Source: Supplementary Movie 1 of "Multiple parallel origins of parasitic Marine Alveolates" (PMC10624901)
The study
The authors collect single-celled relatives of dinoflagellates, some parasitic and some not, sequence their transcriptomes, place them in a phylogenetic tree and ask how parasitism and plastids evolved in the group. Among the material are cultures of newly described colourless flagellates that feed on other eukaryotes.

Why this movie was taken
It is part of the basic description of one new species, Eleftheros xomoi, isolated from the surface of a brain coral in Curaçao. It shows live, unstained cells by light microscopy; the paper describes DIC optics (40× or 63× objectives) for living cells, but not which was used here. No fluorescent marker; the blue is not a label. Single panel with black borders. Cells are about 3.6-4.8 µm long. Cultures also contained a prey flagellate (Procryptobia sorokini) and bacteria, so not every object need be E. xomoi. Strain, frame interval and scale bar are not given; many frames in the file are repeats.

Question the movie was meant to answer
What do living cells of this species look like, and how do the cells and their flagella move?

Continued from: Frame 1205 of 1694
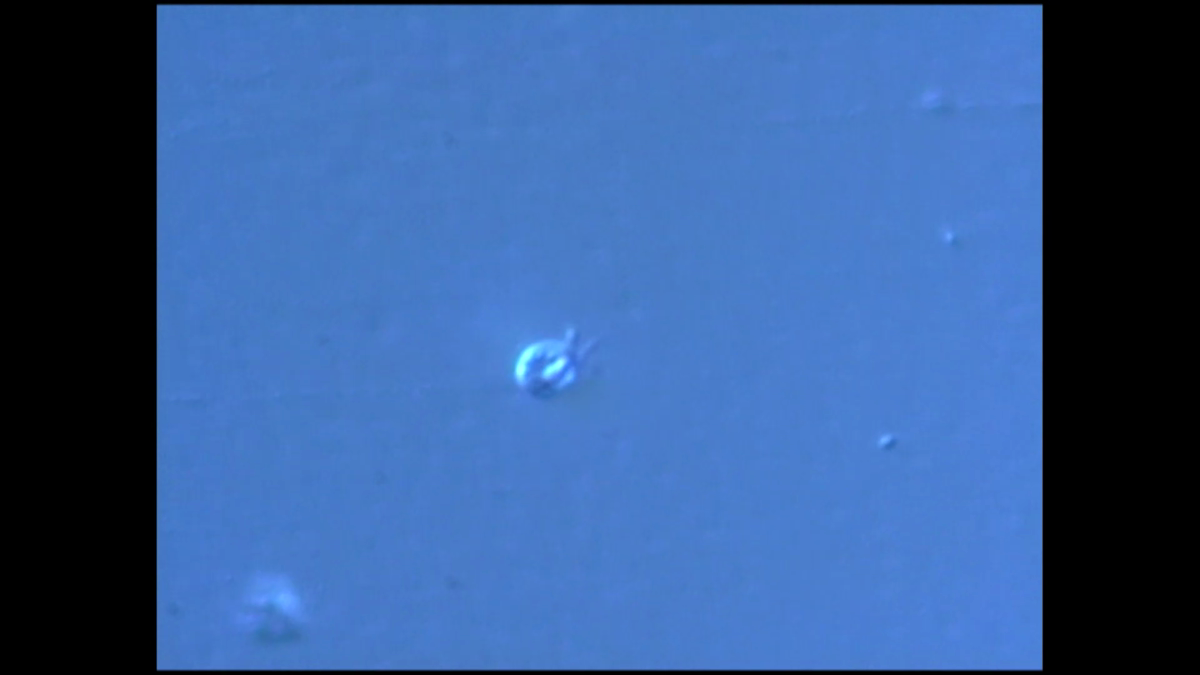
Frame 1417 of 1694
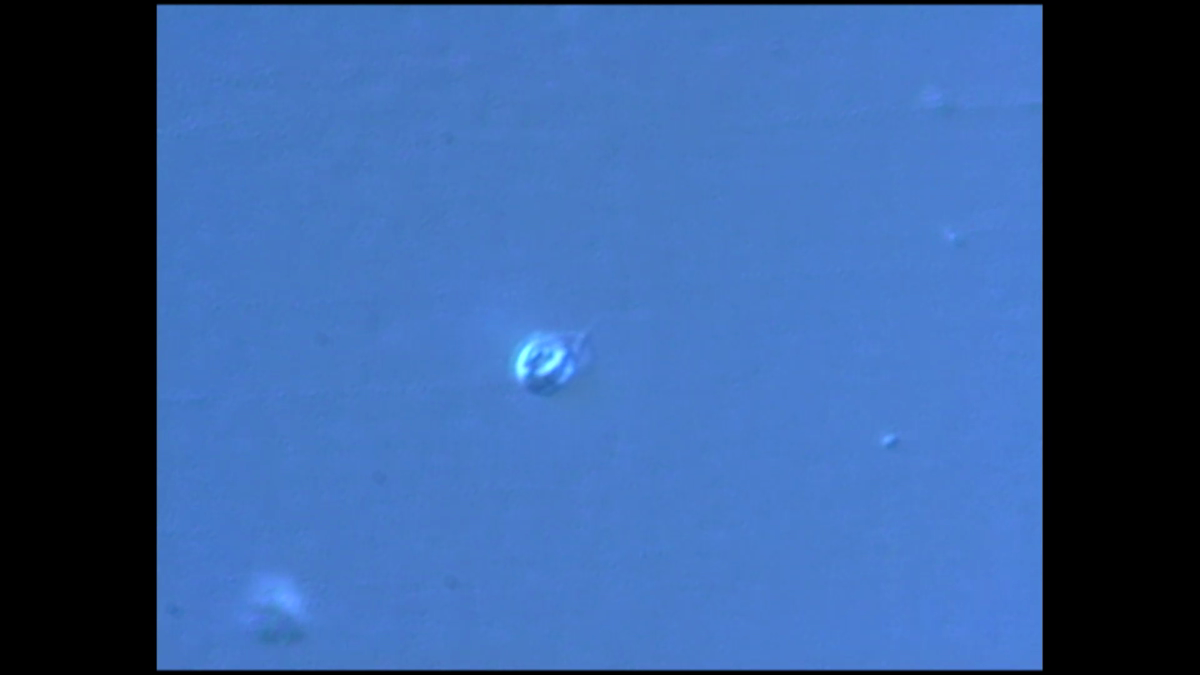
The cell keeps beating its flagella without going anywhere, so the beat is not being turned into travel. Its place among the small specks changes by less than about a tenth of a body length. Its body does pivot slowly: the bright edge and the refractile bar inside both turn by roughly 10 degrees in the same direction, as if the cell swings on a fixed point.

The near flagellum flips between standing up, where it often ends in a small knob, and lying close along the end of the body, sometimes from one stored frame to the next at steady focus. These reversals fit an active beat faster than the movie resolves. The outer thread keeps a similar slant and changes less, so the two flagella probably have different beats. A weak hold probably resists their thrust. In bacteria-eating flagellates of the excavate type, beating while attached drives a feeding current, but related alveolate predators make none (PMC13128348), and no particle is drawn in here.

When a particle-covered surface, probably bearing bacteria, comes into focus, the cell blurs while the lines remain visible. The lines therefore do not fix the cell's depth, and my earlier argument that it lies against their surface is weaker.

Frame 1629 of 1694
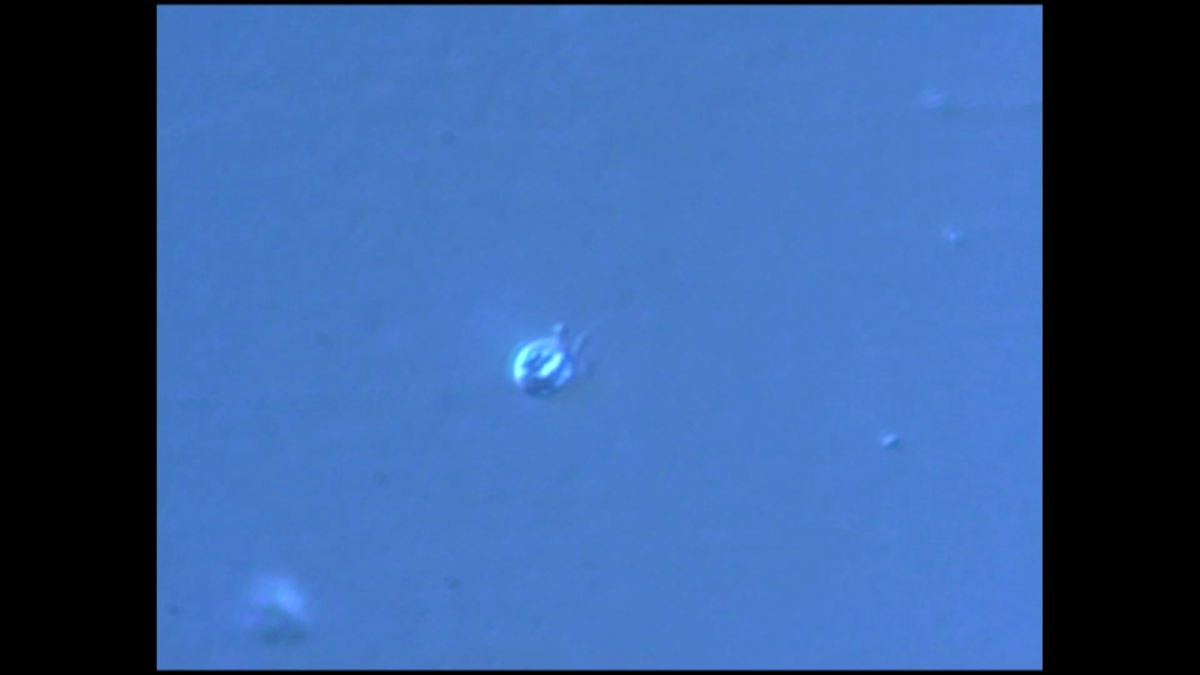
The cell is still beating its flagella on the spot, and a weak hold on the glass again looks the likeliest reason it goes nowhere. It shifts less than about a tenth of a body length against the specks, but it rocks in the plane: the bright edge and the internal bar swing back by about 20 degrees, then return much of the way. Rocking about a fixed place is what a cell held at one point would do as its flagella push sideways. At one point the cell is reasonably sharp together with the particle-covered surface, which tempers my last note: the cell probably lies close to that surface, though no contact is resolved.

The near thread ends in a knob in one stored frame and has folded along the body in the next, then stands again, all at steady focus. The knob is therefore probably a bend or out-of-plane tip of a beating flagellum; a trapped bacterium or fixed protrusion would not come and go this way. The outer thread slants more steadily, and stays visible in several views where the body is blurred, so it lies partly at another depth. No uptake is seen. The passing changes inside the body largely accompany refocusing, so they do not show organelles moving.

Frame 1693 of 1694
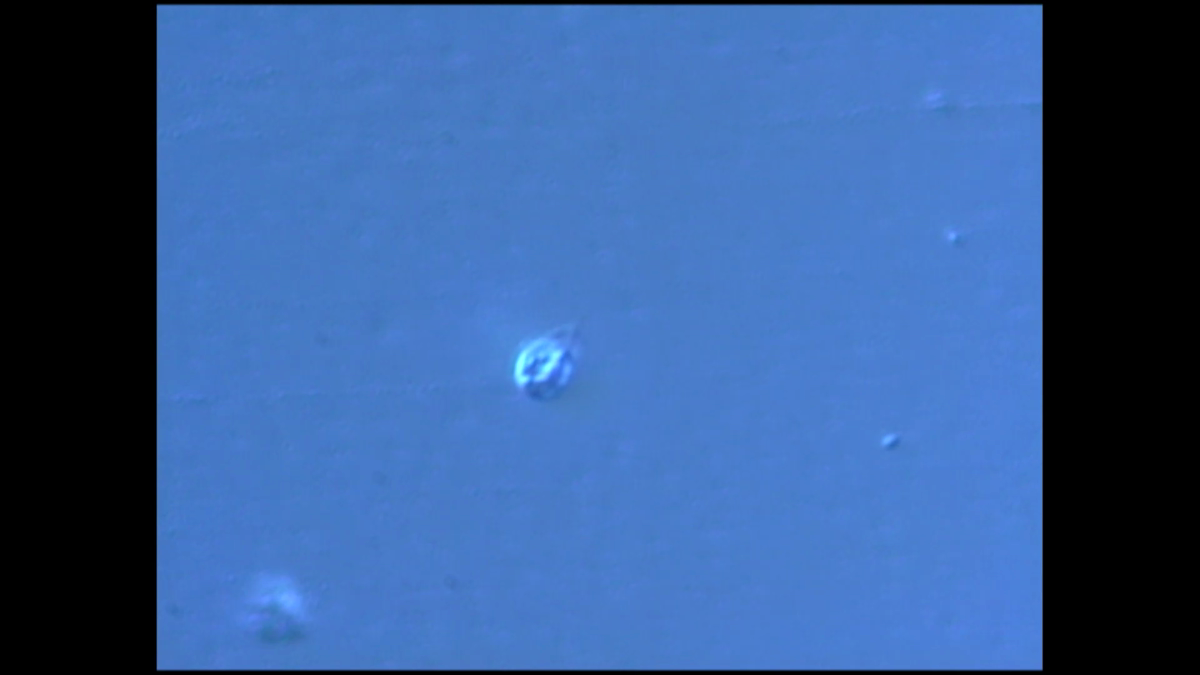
The cell ends the movie as it spent this whole stretch, beating its flagella while staying in place. Its position among the specks changes by less than about a tenth of a body length, while its bright edge and internal bar pivot by roughly 15 degrees. Weak adhesion at one point remains the likeliest reason.

The near flagellum alternates between a knob-tipped upright position and a low arch folded toward the outer thread, often within three frames and at steady focus. That rules against a fixed protrusion and fits a flagellum repeating a bend too fast to time here. When body and specks blur together, the outer thread stays visible, so that flagellum probably extends out of the body's plane. It changes its slant less than the near one, which again suggests two flagella with different beats.

Overall, *Eleftheros* cells swim in flat circles with trailing flagella, can pivot nearly in place, and can hold position with active flagella. The beat rate stays unresolved, and no feeding was seen.

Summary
*Eleftheros xomoi* has no photosynthesis to live on, so it must find and eat other eukaryotes, and swimming is probably part of how it feeds. At this size inertia is negligible, so the cell travels only while its flagella drive it, presumably by dynein-powered bending.

In frames 1-808 a cell swims in closed circles, about 15 turns, all clockwise as viewed. Most laps are 7-10 µm across and take about 30 frames; some widen to 15-20 µm (around 150-240 and 640-730). It never settles, apart from the held image at 460-595. Each body shape recurs at the same heading, so it turns in the plane with one face toward us and does not need to roll. From 811, after a probable cut within the same patch, a cell turns counterclockwise: it sweeps a broad loop, touches or nearly touches a small rod (904-913), pivots almost in place (about 960-1060), then swims off by 1105. Fine threads, probably flagella, trail behind.

From the cut at 1109 to 1693, possibly another cell holds its place. It creeps about 1 µm by 1197, then stays within about a tenth of a body length, rocking by 20-30 degrees while its flagella beat. Weak adhesion is likely but unseen.

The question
The movie answers it largely. The cell is small, colourless and round to oval, about 4 µm long against the scale bar, with a ridged or notched surface and refractile contents of unknown identity. Two fine threads, probably flagella, diverge from one end, best seen at 1109 and 1205.

Cell movement is clear: circling, pivoting, runs and holding position. Travel is about 0.7 µm per frame in the clockwise circles and 0.4-0.6 in later runs; without a known frame interval this is not a true speed. Flagellar movement is partly answered. During swimming they trail. In the held cell the near one repeatedly stands up and folds, often within three frames, while the outer one keeps a steadier slant. Beat rate, waveform, full length and insertion are unresolved.

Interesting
First, circling with one face toward us resembles *Psammosa*, an early-branching dinoflagellate that circles without rotation on a surface but rotates in open water (PMC3377698). Near-surface swimming probably explains it here, though confinement or a search strategy could. I am confident of the circles, moderately of the cause. Tracking in deep chambers and at known distances from glass would test it.

Second, the turning sense reverses between the two clips of the same patch. The cell may be facing the other way up or swimming at the opposite glass, it may be another individual, or its beat may have changed. Low confidence in the cause. Long uncut tracks with depth recorded would separate these.

Third, the two flagella seem to differ: in the held cell one flips rapidly while the other moves less. Holding on while beating could be feeding, but colponemid predators make no feeding current (PMC13128348), so it may be rest, weak attachment or simply sticking. Moderate confidence in the difference. High-speed imaging with tracer beads and prey, plus electron microscopy of the flagella, would tell.

